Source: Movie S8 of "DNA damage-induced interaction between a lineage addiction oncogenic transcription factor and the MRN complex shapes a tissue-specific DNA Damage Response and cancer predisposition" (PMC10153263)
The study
The authors ask whether MITF, a transcription factor of melanocytes and melanoma, has a role in the response to DNA damage. They damage a defined line across the nucleus with a 750 nm near-infrared laser (laser microirradiation, LMI) and film tagged proteins in living cells by confocal microscopy.

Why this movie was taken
It tests kinase and PARP inhibitors on a mutant MITF. Human 501mel melanoma cells stably express GFP-MITF S325E (green), in which serine 325 is replaced by glutamate to mimic phosphorylation. Green reports where the fusion protein is and how much there is. Three panels, one nucleus each: left, DMSO (control); middle, NU7441 (DNA-PK inhibitor); right, olaparib (PARP inhibitor); cells were treated before irradiation. The printed clock, read as min:s relative to LMI, runs from -00:15 to 01:00 over 16 frames, about 5 s apart. No scale bar is visible, and the irradiated line is not marked.

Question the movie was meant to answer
How does GFP-MITF S325E distribute in the nucleus after laser damage, and does inhibiting DNA-PK or PARP make a difference?

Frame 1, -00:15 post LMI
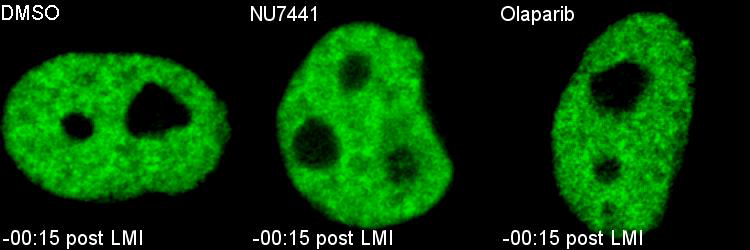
MITF is a basic helix-loop-helix leucine-zipper transcription factor that works as a dimer, binding E-box and M-box sequences to drive pigment-cell, survival and proliferation genes. In each of these three 501mel nuclei, the GFP-tagged S325E form sits throughout the nucleoplasm before any damage, as expected for a factor that exchanges rapidly between free diffusion and brief chromatin binding. Its fine mottling probably reflects uneven chromatin density and binding, plus some detector noise. The large dark compartments are almost certainly nucleoli, from which the fusion protein is largely excluded; they look less empty in the NU7441 nucleus, perhaps because of focal depth. Little signal lies outside the nuclei, so the fusion protein is mainly nuclear.

The laser will break DNA along a line. In other work, PARP1 senses breaks within seconds and builds poly(ADP-ribose) chains that recruit proteins and loosen chromatin, while Ku brings DNA-PK to double-strand ends, where it phosphorylates nearby proteins. Glutamate at 325 imitates a permanent phosphate, so the test is whether this mutant still depends on either enzyme to redistribute. At 15 s before irradiation, no nucleus shows a stripe of enrichment or depletion, and neither inhibitor has visibly disrupted the nucleoplasmic distribution, giving each cell its own baseline.

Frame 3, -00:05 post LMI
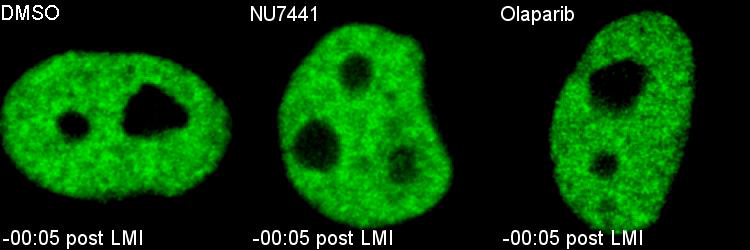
GFP-MITF S325E stays at steady state in all three nuclei through the last seconds before damage. The protein still fills the nucleoplasm, remains largely excluded from the nucleoli and shows no linear enrichment or depletion. Its overall level does not fall appreciably, so imaging alone is neither bleaching it strongly nor driving it out of the nucleus.

The fine mottling changes from frame to frame while the nucleoli keep their shapes. Chromatin domains barely move in 5 s, so much of the finest grain is probably detector noise, and only the broader, more persistent unevenness is likely to reflect chromatin. This pattern fits a mobile pool, but steady brightness cannot reveal how fast individual molecules exchange.

Each nucleus therefore provides a stable baseline over 10 s. A line of gain or loss that appears across a nucleus after irradiation and persists over several frames would stand out from this flicker as a response to the laser.

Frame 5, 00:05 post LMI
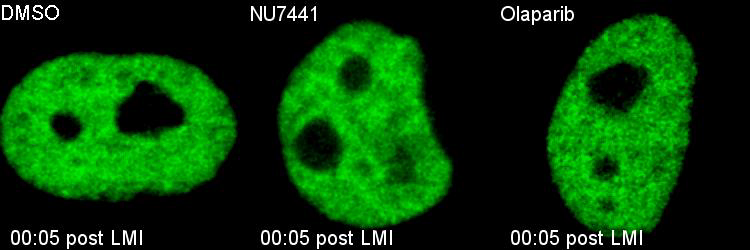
GFP-MITF S325E may already be starting to gather in the DMSO nucleus 5 s after irradiation. A broad, straight zone beside the smaller nucleolus, resuming beyond the large one, is about a tenth brighter than before damage, whereas the same zone had varied by only one or two per cent. It is hard to see by eye, and one time point could still be a chance of chromatin or focus. Breaks and PARP1 activation are probably already under way, since other work places PARP1 at laser damage within seconds, but this movie carries no marker to confirm that. The NU7441 and olaparib nuclei show no comparable line, so neither inhibitor's effect can be judged yet. The lack of a dark track means any bleaching was slight, or was refilled quickly by mobile protein.

The DMSO nucleus lengthens slightly while its nucleoli shift the opposite way and the larger one changes outline. In the NU7441 nucleus, one nucleolus becomes less distinct while the others stay clear. Small nuclear deformation or a change in focal depth explains these better than MITF entering nucleoli.

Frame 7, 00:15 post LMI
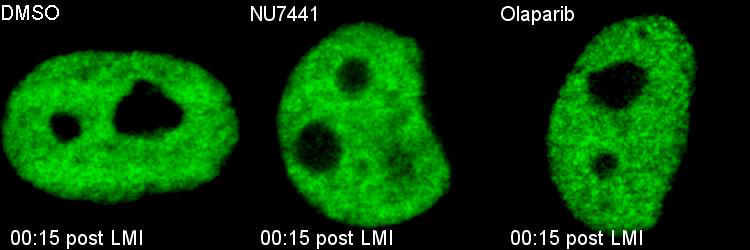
GFP-MITF S325E is now gathering along two straight, roughly parallel bands in the DMSO nucleus. One lies beside the smaller nucleolus and resumes beyond the large one; the other runs along the opposite side of the nucleus. By 15 s both are about 20% brighter than the nucleoplasm between and outside them, which has begun to dim. Straight, parallel bands that were absent before irradiation are unlikely to be chromatin texture. In companion movies, wild-type GFP-MITF also forms two parallel bands at nearly this spacing, so the laser was probably drawn along two lines. Mobile protein is probably being held briefly on damaged chromatin, fast enough to fit an early step of the response.

In the olaparib nucleus, a faint line just above the middle nucleolus is about 10% brighter at 10 and 15 s, so some capture may proceed with PARP inhibited. The NU7441 nucleus shows no line.

In the olaparib nucleus, the smallest nucleolus fades as a small dark spot appears near the opposite pole, probably through slight tilting or focal drift. In the DMSO nucleus, the nucleoli stay displaced, so slight rolling is likely.

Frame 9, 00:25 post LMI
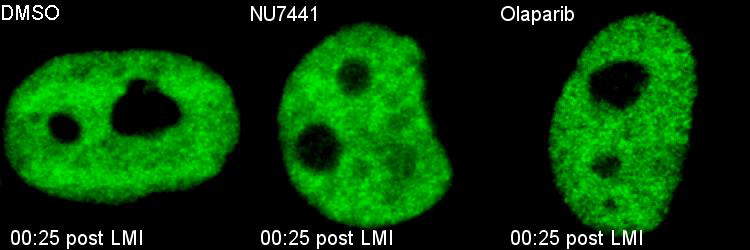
GFP-MITF S325E keeps accumulating along both bands in the DMSO nucleus, which are about 30% brighter than the surrounding nucleoplasm at 25 s. The bands gain little further signal of their own while the nucleoplasm outside them dims, as expected if mobile protein is drawn from the free pool, although slight bleaching or focal change may add to this. Capture is broad rather than razor-sharp, probably because chromatin around the breaks, and not only the breaks, holds the protein.

The olaparib nucleus now carries a second faint line, across the pole side of its large nucleolus, in addition to the one above its middle nucleolus. Their separation matches that of the DMSO bands, so they probably mark the same two-line irradiation, with capture weaker and later under PARP inhibition. The NU7441 nucleus is patchy as before damage, without paired bands.

In the olaparib nucleus, the smallest nucleolus returns by 20 s while the spot at the opposite pole disappears. That reversal supports the tilting or focal drift suggested earlier, rather than nucleolar disassembly after damage.

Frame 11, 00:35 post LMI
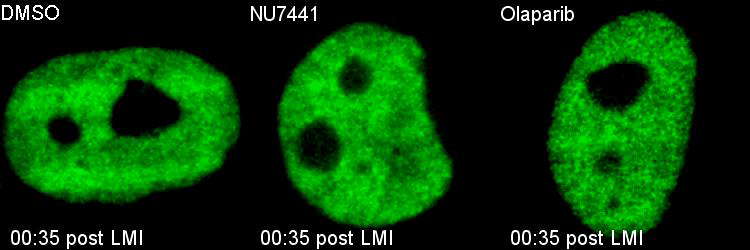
GFP-MITF S325E stands out clearly on both bands in the DMSO nucleus, now nearly 40% brighter than the nucleoplasm between and outside them. The nucleus has begun to turn slowly, and the bands tilt with its long axis and nucleoli. Bands that move with the nucleus belong to its chromatin rather than to illumination, which supports retention on damaged DNA over an imaging effect. Molecules probably still exchange, since much protein remains dispersed.

In the olaparib nucleus, the line just above the middle nucleolus holds about 14% above its surroundings, and the second, on the pole side of the large nucleolus, persists more faintly. Paired lines lasting over several frames indicate accumulation despite PARP inhibition, though weaker than in the control. The NU7441 nucleus keeps the patches it had before damage and shows no clear line, which could mean that DNA-PK activity supports capture, but one cell cannot show it.

The small dim spots sharpening in the NU7441 nucleus are probably nucleoli moving into focus, not protein lost from damage.

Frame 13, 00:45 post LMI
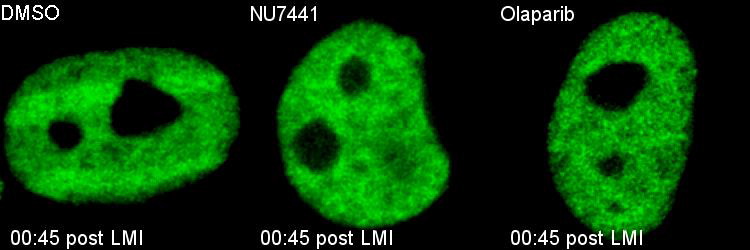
GFP-MITF S325E accumulation in the DMSO nucleus is approaching a plateau: both bands stay about 40% brighter than the surrounding nucleoplasm, little more than 10 s ago. Binding and release are probably coming into balance, with most molecules still free. The bands keep turning with the nucleus and its nucleoli, as chromatin-bound protein should.

In the olaparib nucleus, the line on the pole side of the large nucleolus strengthens to roughly 15-20% above its surroundings, while the one above the middle nucleolus weakens to a grainier streak at 45 s. PARP inhibition therefore has not abolished capture in this cell, although both lines are fainter than the control's. In the NU7441 nucleus the patches remain those present before irradiation, and no paired lines appear. The contrast with the control fits reduced capture when DNA-PK is inhibited, but poor damage or focus in this one cell could do the same.

The small dim spots in the NU7441 nucleus blur again, consistent with focal drift.

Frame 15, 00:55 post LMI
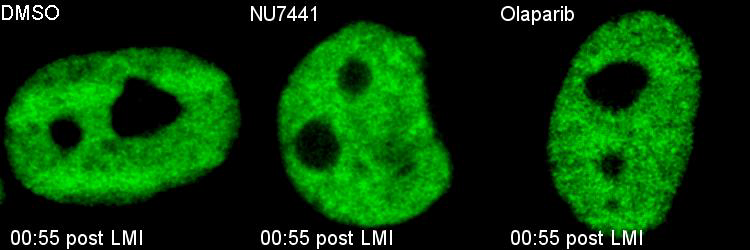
GFP-MITF S325E holds both bands in the DMSO nucleus without building them further: they remain just under 40% brighter than the surrounding nucleoplasm at 50 and 55 s. A steady level reached in well under a minute fits binding and release in balance on damaged chromatin, though it does not reveal how quickly individual molecules exchange. The nucleoplasm outside the bands has stopped dimming, so continuing loss by bleaching must be small.

In the olaparib nucleus, both lines persist, about 20% brighter than their surroundings on the pole side of the large nucleolus and 10-15% above the middle one. Their outlines flicker with the detector noise of this grainier cell, but their places do not. Accumulation thus continues with PARP inhibited, more weakly than in the control. The NU7441 nucleus remains patchy with no paired lines.

A dim spot sharpens near the bulging side of the NU7441 nucleus, within the nucleolus that faded earlier, probably because that nucleolus is drifting back into focus.

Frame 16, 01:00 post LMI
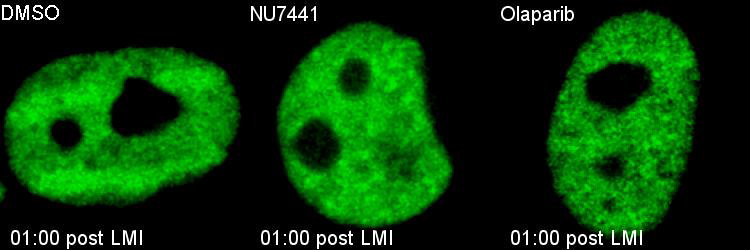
GFP-MITF S325E ends the first minute enriched on two parallel bands in the DMSO nucleus, still nearly 40% brighter than the nucleoplasm around them, while much of the protein remains dispersed. Straightness, appearance after irradiation and turning with the nucleus all favour retention on chromatin along two laser lines over uneven chromatin or nuclear thickness.

In the olaparib nucleus, the two fainter lines persist, nearly 20% and 12% above their surroundings, so PARP activity is not strictly needed for capture in this cell. Whether it speeds or strengthens capture needs more cells. The NU7441 nucleus ends without clear paired bands, and its fading nucleolus stays only partly visible.

The phosphate mimic therefore supports rapid but partial recruitment in the control. If the lack of bands under NU7441 is general, DNA-PK would act through something besides serine 325, since the mutant already carries the mimic there; incomplete mimicry, weaker damage or a different focal plane could also explain it.

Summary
MITF works as a dimer that binds DNA briefly and otherwise moves through the nucleoplasm. In these 501mel nuclei, GFP-MITF S325E starts evenly spread and largely excluded from the nucleoli (-00:15). Laser damage probably activates PARP1 and DNA-PK within seconds, as other work shows, although no marker here confirms it. In the DMSO nucleus, the mutant gathers on two straight, parallel bands: the first is faint at 00:05, both are clear by 00:15, and they level off by about 00:35-00:45 at nearly 40% above the surrounding nucleoplasm. That nucleoplasm dims by 15-20%, consistent with protein being drawn from the free pool, with some bleaching or focal change. The bands turn with the nucleus, so the protein is probably held on damaged chromatin. The olaparib nucleus develops two fainter lines at the same spacing, the first from 00:10 and the second by 00:25. The NU7441 nucleus stays patchy, as before damage. Much of the protein remains dispersed throughout; the DMSO nucleus loses about 7% of its mean signal and the others little.

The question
GFP-MITF S325E is recruited rapidly but partially to laser damage in the control nucleus, on what are probably two irradiated lines. Companion movies support this reading: wild-type GFP-MITF forms paired bands at nearly the same spacing under DMSO and with ATM or ATR inhibited. Olaparib does not abolish recruitment of the mutant here, but the lines are weaker, about 10-20% above their surroundings. Under NU7441 no clear pair appears; any gain is at most a few per cent. The movie therefore suggests a stronger effect of DNA-PK than of PARP inhibition, but one nucleus per treatment and an unmarked laser line cannot establish either.

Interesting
NU7441 seems to block a mutant that already mimics phosphorylation at serine 325. DNA-PK might act on another site or another protein, or glutamate might be an imperfect mimic. Confidence that this nucleus lacks bands is moderate; that DNA-PK inhibition is the cause, low. Measure many cells per treatment with a co-imaged damage marker, and include GFP alone and unirradiated cells.

The olaparib lines appear later and weaker than the control's. PARP-driven chromatin loosening might speed MITF's access without being essential; a grainier, differently focused cell is the alternative. Confidence in the lines is moderate to high, in the mechanism low. Compare recruitment rates with and without olaparib, with a chromatin label to follow loosening.

The DMSO nucleoli shift soon after irradiation and the nucleus then turns by about 8°, carrying the bands. Rolling is likeliest; damage-induced chromatin relaxation is a guess. In the NU7441 nucleus, one nucleolus fades from 00:05 and partly returns by 00:55, probably through focal drift. Three-dimensional imaging of irradiated and unirradiated nuclei would separate these.

